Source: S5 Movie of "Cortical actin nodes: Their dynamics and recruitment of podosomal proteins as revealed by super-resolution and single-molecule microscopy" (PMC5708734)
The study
The authors use super-resolution, TIRF and single-molecule microscopy to examine actin structures on and near the cytoplasmic surface of the plasma membrane, and test which proteins are found at small actin clusters there.

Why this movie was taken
It is one of a set following single molecules of podosome-associated proteins, here the adaptor Tks4, together with actin. Living, unstimulated NRK cells (fibroblastic) express Lifeact-mGFP (green, marks filamentous actin; in TIRF it shows stress fibres and small actin clusters, while the fine meshwork is not resolved) and Halo-tagged Tks4 labelled with the dye TMR (red spots, imaged at single-molecule level). TIRF at 37°C shows only about 100 nm above the coverslip, at the ventral membrane. One merged two-colour panel, 60 Hz (16.7 ms per frame); 216 frames would be about 3.6 s if none were skipped. No clock is printed. The paper is unclear on whether the two colours were recorded simultaneously or alternately. Scale bar 5 µm; field about 20 µm wide.

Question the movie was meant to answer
Where do individual Tks4 molecules appear at the ventral membrane relative to the actin structures, how do they move, and how long do they stay?

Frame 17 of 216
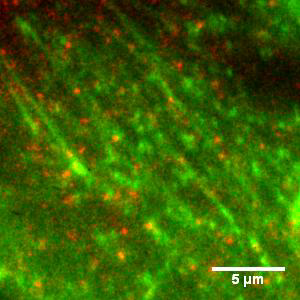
The ventral cortex of this unstimulated NRK cell combines contractile stress fibres, which transmit tension toward adhesions, with small actin clusters at the membrane; Lifeact marks roughly parallel bundles with many submicrometre patches between them. The haze around them probably includes the fine cortical meshwork, which TIRF cannot resolve.

Tks4 is a Src-substrate scaffold. From other work, its PX domain binds phosphoinositides and its SH3 domains recruit partners that help organise actin at podosomes and invadopodia (reviewed in PMC7663256). A molecule arriving from the cytosol could therefore be held by lipid, by proteins at an actin structure, or by both. Following single molecules can separate brief membrane visits from longer capture, and free diffusion from confinement.

At this moment Tks4 is dispersed over the ventral membrane as dozens of discrete spots. Some coincide with or border actin patches and stress fibres, including the thick bundle on the left, while others lie where Lifeact is weak, so visible actin does not seem to be required for Tks4 to be there. With both signals this dense, some overlap must be chance, and one frame cannot show binding or dwell time. The fainter, smeared spots may be moving molecules or simply noise. No mature podosomes or rosettes are evident, as expected without stimulation, but the small patches could still share podosome proteins, which is what this experiment tests.

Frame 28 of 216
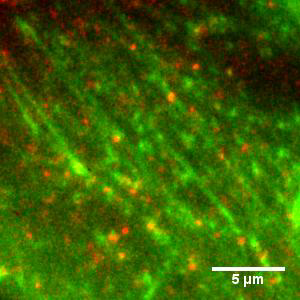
Tks4 now separates into molecules that are held and molecules that pass through quickly. Over about 0.18 s, if no frames were skipped, the spot on the actin patch beside the thick left-hand stress fibre barely shifts, and several spots at other patches also stay put. A membrane protein diffusing freely at around 1 µm²/s would typically wander most of a micrometre in that time, so these molecules are probably bound to something nearly immobile. A spot on the upper central stress fibre also persists and brightens, perhaps as a second Tks4 arrives.

Visible actin is not the only place of capture: two spots where Lifeact is weak persist too, perhaps held by lipid, other partners or unresolved meshwork.

Other spots vanish within a few frames, while new ones appear, including one beside a lower actin patch. Loss could mean unbinding, fast movement, blinking or bleaching. Stress fibres and patches stay essentially fixed, so Tks4 exchanges on a nearly static scaffold.

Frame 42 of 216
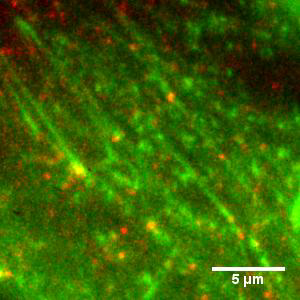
Some Tks4 is held for much longer than the brief visits around it. Spots on the upper central stress fibre, on the patch between it and the thick left-hand bundle, and on a lower patch stay in place across this 0.23 s, if no frames were skipped. They probably remain bound to an immobile site, although rapid replacement at the same site would look similar. The patch spot dims and recovers, which could be dye flicker or exchange.

Other visits are much shorter: one Tks4 spot lights up the thin left-hand fibre and is gone again within about 80 ms. A spot off the bundles lasts longer, then fades without moving far, so it unbound, blinked or bleached. Tks4 signal recurs beside the thick bundle, and now also overlaps its bright end, perhaps through repeated short captures.

One persistent spot in a Lifeact-poor area still argues that visible F-actin is not required for capture. The fibres barely change, so actin remodelling does not explain this turnover.

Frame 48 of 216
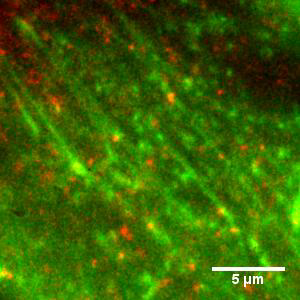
Tks4 keeps being captured at discrete sites while other sites lose it. Beside the thick left-hand stress fibre, a Tks4 spot appears over a faint small actin patch that was already there, brightens in the next frame and is still there about 30 ms after it appeared. This Tks4 was therefore probably caught by a pre-existing structure, though it is too early to tell capture from a brief visit.

At the bright end of the thick bundle, the Tks4 signal drops away within about 50 ms while Lifeact stays, so the actin outlasts its visitor. The long-held molecules on the upper central fibre and the neighbouring patch remain, now for at least 0.33 s since frame 28 if no frames were skipped.

In the Lifeact-poor area, a second Tks4 spot appears within about half a micrometre of the persistent one. That may be chance, or a local site with several binding places, such as lipid or unresolved meshwork. On the lower stress fibre, spots change position by roughly half a micrometre, through either movement or replacement.

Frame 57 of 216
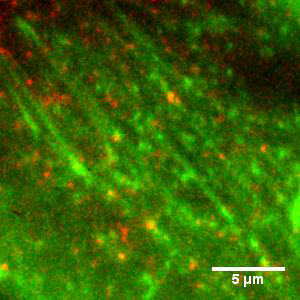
Tks4 continues to divide between long holds and short visits, and the difference is widening. Tks4 on the upper central stress fibre and the neighbouring patch stays in place, now for about 0.48 s since frame 28 if no frames were skipped. Signal on the lower patch also persists. A second Tks4 spot now lies just beside the one on the upper fibre, probably a separate arrival, though so brief an overlap cannot show whether it binds.

Other actin sites held Tks4 only briefly. The spot caught over the faint patch beside the thick left-hand fibre is lost within about 50 ms, so it now looks like a short visit. Another spot alongside that bundle shifts by roughly half a micrometre before disappearing, by sliding, diffusion or replacement. The short actin strand below the persistent patch gains Tks4 signal, which then weakens within about 0.1 s.

Because these actin structures remain, actin loss does not explain the departures; unbinding, bleaching or blinking could. The Lifeact-poor site becomes a pair: after the earlier two spots blur together, the original one keeps its place and a second settles about 0.5 µm from it over the last 35–50 ms. A second nearby binding place would explain this, in the absence of resolved actin.

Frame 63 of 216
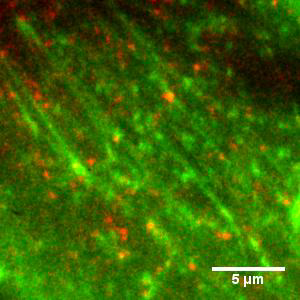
Tks4 now shows a state between firm capture and rapid passage: slow movement close to actin. Beside the upper part of the thick left-hand stress fibre, a broad group of Tks4 signals gives way to two spots, which stay near each other and shift toward the bundle by about 0.3–0.5 µm over the last 35–50 ms. A new spot near the bundle's bright end persists for about 70 ms and edges toward it. Weak, reversible binding or confinement by cortical meshwork could slow these molecules, but random diffusion can also look directed over so few steps.

The patch spot stays on one edge of its Lifeact patch, and signal on the upper central fibre persists, now about 0.58 s after frame 28 if no frames were skipped. The neighbouring spot on that fibre is lost within about 50 ms, so it was a brief visit, or bleached or blinked. Paired signal in a Lifeact-poor area below also remains, which still suggests holding without resolved F-actin.

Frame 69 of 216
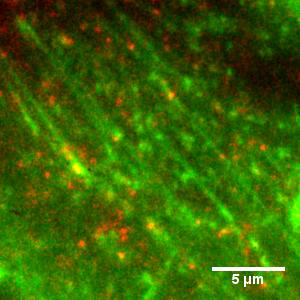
Tks4 is being captured along the thick left-hand stress fibre. Signal builds near its bright end over about 50 ms, until at least two sites overlap the bundle. Lifeact hardly changes there, so this is probably several molecules arriving at existing actin or nearby adhesion proteins rather than new filament assembly. Diffusion of the earlier neighbouring spot onto the bundle is possible, but its path cannot be followed. On the thin left-hand fibre, Tks4 signal spreads over the upper part for about 50 ms and then weakens, another short visit.

Of the two spots that seemed to approach the thick bundle, the more traceable now lies about half a micrometre farther from it, so that shift was probably random diffusion rather than directed movement or slowing by actin.

On the upper central fibre the Tks4 signal shrinks and dims but stays in place, about 0.68 s after frame 28 if no frames were skipped; one of several molecules may have left or bleached. The patch spot also holds. In the lower Lifeact-poor area, spots come and go around a persistent pair, consistent with a local capture site.

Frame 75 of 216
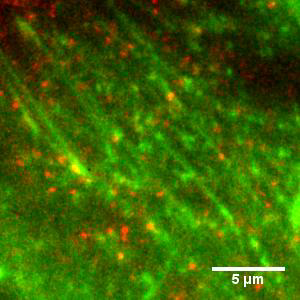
Tks4 can switch from being held to moving. Just outside the bright end of the thick left-hand stress fibre, one spot stays in place for about 50 ms, then shifts roughly half a micrometre from the bundle to the edge of a faint actin patch. This fits release from a weak hold, membrane diffusion and perhaps recapture, although replacement by another molecule is possible.

On the bundle itself, the upper of the two sites noted earlier loses most of its Tks4 signal within about 50 ms, while the bright-end site keeps it. Neighbouring parts of one nearly unchanged bundle therefore retain Tks4 differently.

In the lower Lifeact-poor area, the close pair persists for the full 0.1 s as diffuse signal beside it gives way to discrete spots, and one spot farther out drifts about half a micrometre. The upper central fibre's spot is compact and bright again, 0.78 s after frame 28 if no frames were skipped, so its earlier dimming may have been flicker or exchange rather than lasting loss.

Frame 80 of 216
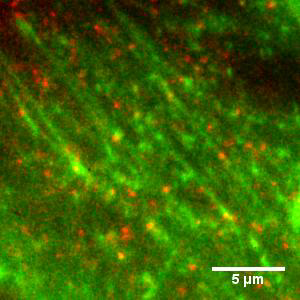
Tks4's long stay on the upper central stress fibre appears to end. Its spot remains until the last frame of this interval, then loses most of its signal within about 17 ms, roughly 0.87 s after frame 28 if no frames were skipped, while Lifeact there remains. The fibre has therefore not disassembled; the molecule probably unbound, bleached or blinked, and since this site dimmed and recovered before, the loss may be temporary.

At the tip of the thin left-hand fibre, a Tks4 spot holds briefly, then shifts about 0.7 µm onto the bundle over roughly 70 ms and stays there for the last two frames. Diffusion followed by capture fits, as does replacement by a neighbour. Signal beside the thick bundle likewise gives way to a bright spot on it, which then weakens.

The lower-right fibre gains Tks4 without clear actin growth. The patch spot and the lower Lifeact-poor cluster persist, so the different lifetimes remain evident both on and off visible actin.

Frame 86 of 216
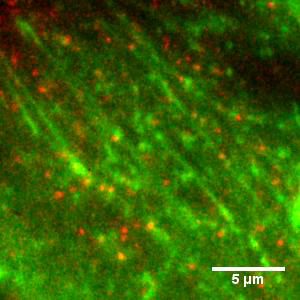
Tks4 now shows holding and wandering side by side. Near the upper cell edge, between the left-hand fibres, one spot keeps its place for about 0.1 s where Lifeact is weak. About 1 µm away, Tks4 signal spreads, splits and becomes compact again at a shifted position. Neighbouring molecules are therefore probably in different states, one bound and one or more diffusing, although noise or overlapping arrivals could mimic some of this.

Several actin sites lose Tks4 while Lifeact remains: the lower-right fibre over the last two or three frames, and most of the thick bundle's bright end. Just beyond that end, two adjacent spots hold for about 50 ms. Tks4 that had reached the thin left-hand fibre shifts back to its tip and dims, so the capture suggested earlier was brief at most.

The upper central fibre has not regained its bright spot. The patch spot continues, about 0.97 s after frame 28 if no frames were skipped, as do the lower patch and the Lifeact-poor pair.

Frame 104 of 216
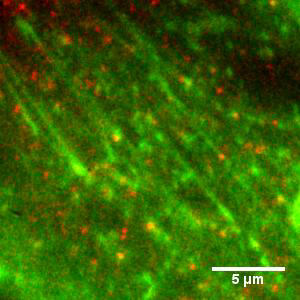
Tks4 capture is site-specific: a few sites keep their signal while most others turn over. Signal remains at the patch beside the thick left-hand stress fibre, the lower patch and the Lifeact-poor pair, with the patch now at about 1.27 s after frame 28 if no frames were skipped. If these are the same molecules, the dye often survives a second, so bleaching alone is unlikely to explain the many losses within 50–100 ms; unbinding or blinking could.

A new hold also begins away from resolved actin. Near the dark, Lifeact-poor region beyond the upper central fibre, a Tks4 spot appears within one frame and then stays fixed for the remaining 0.25 s. Direct binding from the cytosol fits this abrupt arrival, although a dye switching back on would look the same.

The held molecule near the upper cell edge also stays, flickering but fixed for another 0.3 s. Its neighbour's signal appears at scattered positions, too dense to link into one track. Tks4 at the thin left-hand fibre's tip fades, then returns within about half a micrometre and persists for the last 0.1 s, suggesting a reusable binding site, perhaps adhesion-associated. Near the thick bundle's bright end, the adjacent spots give way to one that fades within about 0.15 s, while Lifeact stays. On the right, several Tks4 spots gather beside an actin patch, without obvious actin growth.

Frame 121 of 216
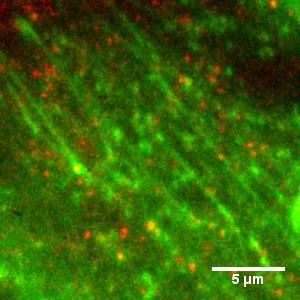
Tks4's long hold on the small actin patch beside the thick left-hand stress fibre appears to end. Its spot is still there about 1.3 s after frame 28, if no frames were skipped, then falls almost to background within one frame and does not return over the next 0.2 s. The Lifeact patch remains, so the actin cluster outlasts its Tks4. The abrupt loss fits release or bleaching of one or a few molecules; a long blink is also possible.

As this hold ends, another begins. About 2.5 µm from the Lifeact-poor pair, where Tks4 had come and gone before, signal builds over about 50 ms and then keeps its place to the end of the interval, where Lifeact is weak. The lower patch and the pair also keep their signal, so the patch's loss is local. Near the upper cell edge, signal stays in one small area but changes shape, suggesting local confinement or exchange rather than one rigidly bound molecule. A new spot just below it holds for about 0.1 s.

On the thin left-hand fibre, Tks4 appears along the shaft for about 50 ms, and the tip spot fades within 0.2 s. Tks4 signal also comes and goes along the thick bundle and strengthens again at its bright end, probably new arrivals at a reusable site on little-changed actin.

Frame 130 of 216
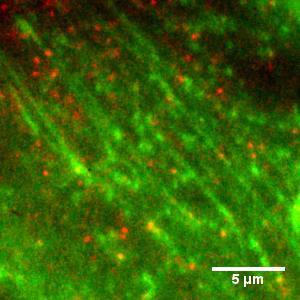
Tks4 molecules near the upper cell edge appear to move between holds. One spot stays put for about 50 ms, dims, then reappears roughly half a micrometre away and stays there for at least another 50 ms. Release, a short membrane excursion and recapture would fit, as would replacement by a neighbour. Just below, the crowded signal resolves into three spots about 1 µm apart. One of these keeps its place throughout this 0.15 s, if no frames were skipped, so the changing shape noted earlier probably came partly from other molecules passing a held one.

On the bright end of the thick bundle, the strengthened Tks4 signal lasts about 0.1 s, then dims by roughly 40% without disappearing, while Lifeact remains. Some molecules there probably left or bleached while others stayed or arrived. Off the bundles, the lower Lifeact-poor site still holds Tks4. Its signal smears, then separates into two spots about 0.4 µm apart, consistent with several nearby binding places or local confinement. The hold that began about 2.5 µm away continues, and the lower patch and the group at the right-hand patch also persist.

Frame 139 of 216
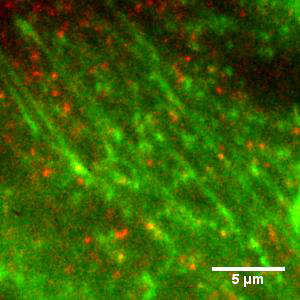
Tks4 near the upper cell edge is still sorting into held and mobile molecules. The spot that seemed to be recaptured there is gone within about 50 ms, so that hold was short; unbinding, blinking or bleaching would all fit. Of the three spots just below it, two keep their places through this 0.15 s, if no frames were skipped. The third blurs and shifts by up to about half a micrometre beside one of them, as expected for a molecule diffusing near a bound one or for repeated arrivals.

Farther toward the thick bundle, scattered Tks4 signal gives way to two compact spots that stay nearly fixed for the last 50 ms, probably diffusing molecules becoming captured where Lifeact is weak. On the neighbouring thin fibre, by contrast, Tks4 spreads along the upper shaft and is largely gone within about 0.1 s while the actin stays.

The lower patch and Lifeact-poor site still hold Tks4, though the pair there merges into one elongated signal, and a separate spot beside it never moves.

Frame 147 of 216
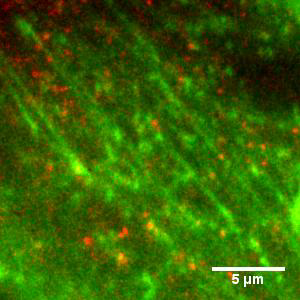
Several of Tks4's holds near the upper cell edge are ending, and they end independently. One spot keeps its place throughout this 0.13 s, if no frames were skipped. A neighbour about 1 µm away stays put for roughly 80 ms, then fades over the next 50 ms. The spot below it dims first, then gives way to a broad streak of signal. The streak exceeds 1 µm, too far for typical membrane diffusion in one 17 ms frame, so it is more likely several molecules or noise. Of the two spots that had seemed captured nearer the thick bundle, the clearer one breaks into weak signal in the last frame, so that capture was short.

Elsewhere Tks4 joins Tks4. A small actin patch about 1.6 µm from the Lifeact-poor pair already carries a fixed spot; within about 35 ms a second appears roughly 0.3 µm from it and the patch's total signal about doubles for the last 80 ms, with no clear Lifeact growth. This fits recruitment of another molecule to an occupied, existing actin site. The pair, the separate spot about 2.5 µm from it, the lower patch and the right-hand group persist, so the losses are local rather than general bleaching.

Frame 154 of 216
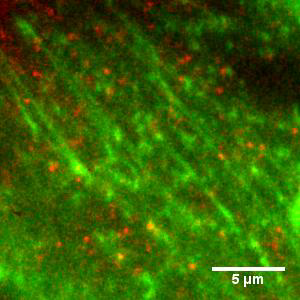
Tks4 is caught at a new site beside the upper part of the thin left-hand stress fibre. A spot appears there within one frame and then moves very little for about 0.1 s, if no frames were skipped. The abrupt arrival and immediate stillness fit direct binding from the cytosol, though fast membrane diffusion into the site or a dye switching back on would look the same. The fibre itself does not visibly change.

Near the upper cell edge, one Tks4 spot still keeps its place, while the broad streak below it breaks up within one frame. This supports several molecules or noise rather than one moving molecule. Toward the interior, weak signal becomes a compact spot that stays for at least 35 ms beside a small actin cluster. A flickering pair closer to the thick bundle largely fades.

The lower patch still carries Tks4, nearly 1.9 s after frame 42; one molecule or serial replacement could explain this. The Lifeact-poor pair and its neighbour dim but remain, so lasting loss cannot yet be told from flicker.

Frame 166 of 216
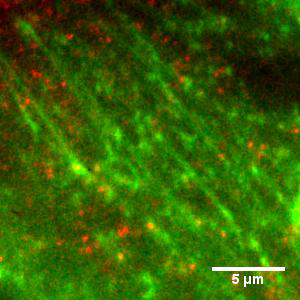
Tks4 caught beside the thin left-hand stress fibre is proving to be a real hold rather than a brief visit. Its spot dims and recovers but keeps its place through this 0.2 s, about 0.3 s in all if no frames were skipped, beside an unchanged fibre. Binding to an immobile partner fits, as does rapid replacement at one site.

Near the upper cell edge, the held Tks4 also remains. Signal joins it within about half a micrometre, then weakens over the next 50–70 ms, probably a passing or briefly caught molecule. About 2 µm away, faint signal becomes a compact spot that then stays fixed for roughly 70 ms where Lifeact is weak, consistent with a new capture. Other spots toward the interior shift or vanish within 35–70 ms.

The Lifeact-poor pair brightens again as a merged cluster, so its earlier dimming was flicker or exchange rather than lasting loss. The lower patch and right-hand group persist, and Tks4 gathers just beyond the thick bundle's bright end without clear actin growth.

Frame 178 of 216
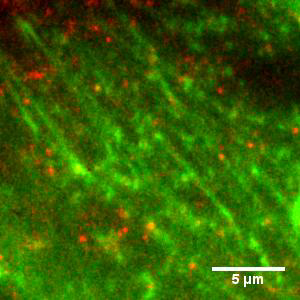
One of Tks4's longest holds ends. The small actin patch about 1.6 µm from the Lifeact-poor pair has carried a fixed Tks4 spot since the recording began, about 2.7 s if no frames were skipped; in the last few frames the spot falls to background within about 35 ms while the Lifeact patch remains. As at the patch beside the thick bundle, the actin outlasts its Tks4, and release, bleaching or a dye blink could each explain it.

Tks4 is now held beside the thin left-hand stress fibre for about 0.5 s in total, while a molecule close by stays only briefly. The second spot appears on the fibre itself, roughly 0.8 µm from the held one, keeps its place for about 0.1 s, then fades while Lifeact remains. The two sites release independently, so the bundle does not retain Tks4 uniformly.

Toward the interior, Tks4 arrives on a faint, pre-existing actin patch and stays for the last 70 ms, again suggesting capture by existing actin. The capture reported 2 µm from the edge site ends within 35 ms, breaking into diffuse signal. At the edge site, the held Tks4 dims, recovers, then broadens past 1 µm over the last 35–70 ms, probably as neighbours join it.

Tks4 beyond the thick bundle's bright end is lost without actin disassembly. The Lifeact-poor cluster separates into two close spots again, supporting several nearby sites, and the lower patch keeps its signal.

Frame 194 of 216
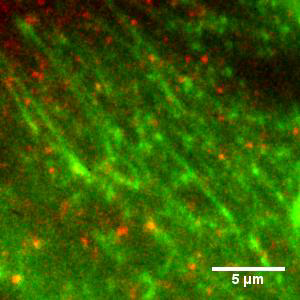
Tks4's hold beside the thin left-hand stress fibre is still lengthening, now to nearly 0.8 s in total if no frames were skipped. A second spot appears about 2 µm from it, toward the interior, and gives way to diffuse signal within roughly 35–50 ms, so only one site retains Tks4.

At the upper-edge site, the broad signal narrows within about 50 ms to compact signal that remains, often with a close neighbour. This supports a held molecule with transient visitors. Tks4 on the interior patch repeatedly dims and recovers at nearly the same place for 0.27 s, through dye flicker or rapid exchange.

Signal near the upper end of the upper central fibre becomes compact and then stays there, suggesting renewed capture without clear actin growth. Tks4 also arrives near the lower left; its brightest spot has been clear for only about 50 ms, so lasting binding is unproven. The Lifeact-poor pair merges again while its separate neighbour weakens. The small actin patch that lost its Tks4 stays empty throughout this 0.27 s, so that loss is more than a momentary flicker. The lower patch still carries Tks4, about 2.5 s after frame 42.

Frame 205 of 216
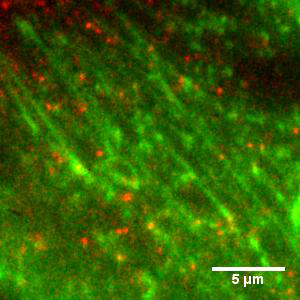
Tks4's long hold beside the thin left-hand stress fibre appears to end. Its spot stays in place for about 70 ms, then is lost within about 17 ms, although the fibre remains. About 1.7 µm away, toward the interior, another spot is already visible before this loss. It is therefore a separate molecule rather than the released one moving over, and its signal recurs there for about 0.1 s with changing shape.

Other losses also leave actin in place: the brightest lower-left spot dims about 80 ms after becoming clear and is gone by about 0.17 s, so it was a short visit, and signal on the interior patch and upper central fibre fades. Meanwhile, Tks4 appears between the thick bundle and a neighbouring actin patch and stays nearly fixed for the last 70 ms, probably a new capture.

In the last two frames Tks4 also returns to the small actin patch it had left about 0.45 s earlier. This points to a reusable site, or to the same dye switching back on; TMR is known to switch often between bright and dark states (PMC11301680). The upper-edge signal persists. The Lifeact-poor pair separates again and its neighbour recovers, so the earlier weakening was flicker or exchange. The lower patch keeps its signal, about 2.7 s after frame 42 if no frames were skipped.

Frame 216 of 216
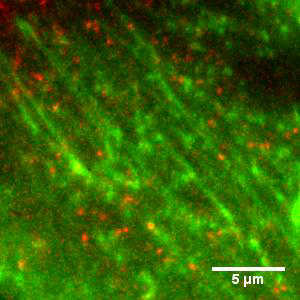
Tks4 is now held between the thick left-hand stress fibre and the neighbouring actin patch. The spot reported there last time stays fixed through this 0.18 s, about 0.25 s in all if no frames were skipped, so it was more than a passing visit. Beside the upper part of the same bundle, Tks4 signal instead shifts by about 0.4 µm in small, uneven steps. This fits loose tethering or confinement, though replacement by a neighbour is possible.

A Tks4 spot about 2 µm from the Lifeact-poor pair also keeps its place for the whole interval, dimming once and recovering. By contrast, Tks4 that had returned to the small actin patch flickers and is lost again after a little over 0.1 s, so the second stay there was far shorter than the first. Interior and lower-left spots are lost within 35–70 ms, while Lifeact hardly changes.

The lower patch still carries Tks4 about 2.9 s after frame 42; the pair, its neighbour and the upper-edge site also persist. By the end, brief visits and long-lived sites coexist on and off resolved actin. The movie cannot separate one long-bound molecule from serial exchange, nor identify what holds it.

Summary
The adaptor Tks4 repeatedly visits a nearly static ventral actin scaffold in this unstimulated NRK cell. Most visits last under about 0.1 s, while a few sites hold signal much longer. The title card gives 60 frames per second and the 200 recorded frames (17–216) contain no repeats; times assume none were skipped. Tks4 stayed on the upper central stress fibre until frame 79 (about 1 s from frame 17), on the small actin patch beside the thick left-hand fibre until frame 107 (1.5 s), and on a small actin patch near the Lifeact-poor pair until frame 176 (2.7 s). That last patch was reoccupied in frames 204–211. The spot beside the thin left-hand fibre arrived at frame 148 and was lost at 199, about 0.85 s later. The lower patch carries Tks4 in every frame, spanning 3.3 s. Actin remained after these losses, so its disassembly does not explain them. Tks4 also persisted where Lifeact was weak. A plausible mechanism is membrane sampling followed by capture by phosphoinositides, proteins or unresolved meshwork, but the movie does not identify the partner. No mature podosome or rosette formed; the movie cannot say which podosome proteins the small clusters contain.

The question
The movie answers partly. Tks4 appears on or beside stress fibres and small actin clusters, but also where little actin is resolved. Enrichment on actin is modest for brief visits: about 25–37% of short-lived spots fall on the brightest fifth of local Lifeact, against about 21% when their positions are displaced by 1.5 µm. It is stronger for persistent sites: 9 of 18 lie there, against about 19% after displacement. Some leakage between the colours could inflate these figures. Some spots stay fixed, while others shift by about half a micrometre in a few frames, consistent with diffusion or replacement. Apparent stays range from tens of milliseconds to at least 3.3 s. True residence times remain uncertain because bleaching, serial exchange and blinking can look alike, and TMR is known to switch often between bright and dark states (PMC11301680). Whether the colours were recorded simultaneously is unclear.

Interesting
1. Tks4 can sit at an actin patch's edge. Beside the thick fibre it stayed about 0.25 µm from the brightest Lifeact for 1.5 s, and from about frame 72 it lay about 0.45 µm from an upper patch. At the lower patch and the small patch near the pair the offset is 0.15 µm or less, so this is not a rule, nor a uniform colour shift. Binding at the cluster's boundary is possible. Confidence: moderate for the first patch, low in general. Test with bead-registered, simultaneous two-colour localisation.

2. The Lifeact-poor pair turns. One spot holds its place within about 0.15 µm from frame 17 to 216; a second settles about 0.5 µm away near frame 56, then moves gradually about 0.6 µm around it by the end, at nearly constant separation. A slowly moving tether would fit, as would successive capture at neighbouring sites. Confidence: high for the rearrangement, low for cause. Test with PX-domain mutants and phosphoinositide or paxillin markers.

3. Two isolated spots are present in every recorded frame, and a third, in a Lifeact-poor area, appears within one frame at 89 and stays to 216. They may be stable anchors, or dye stuck to glass. The companion movies of N-WASP and Tks5, with the same dye, have comparable numbers of persistent sites (14 and 24, against 18 here), so long-lived spots are not particular to Tks4. Confidence: high for persistence, low for binding. Test with cells lacking Halo-Tks4, plus photobleaching-step and recovery measurements.

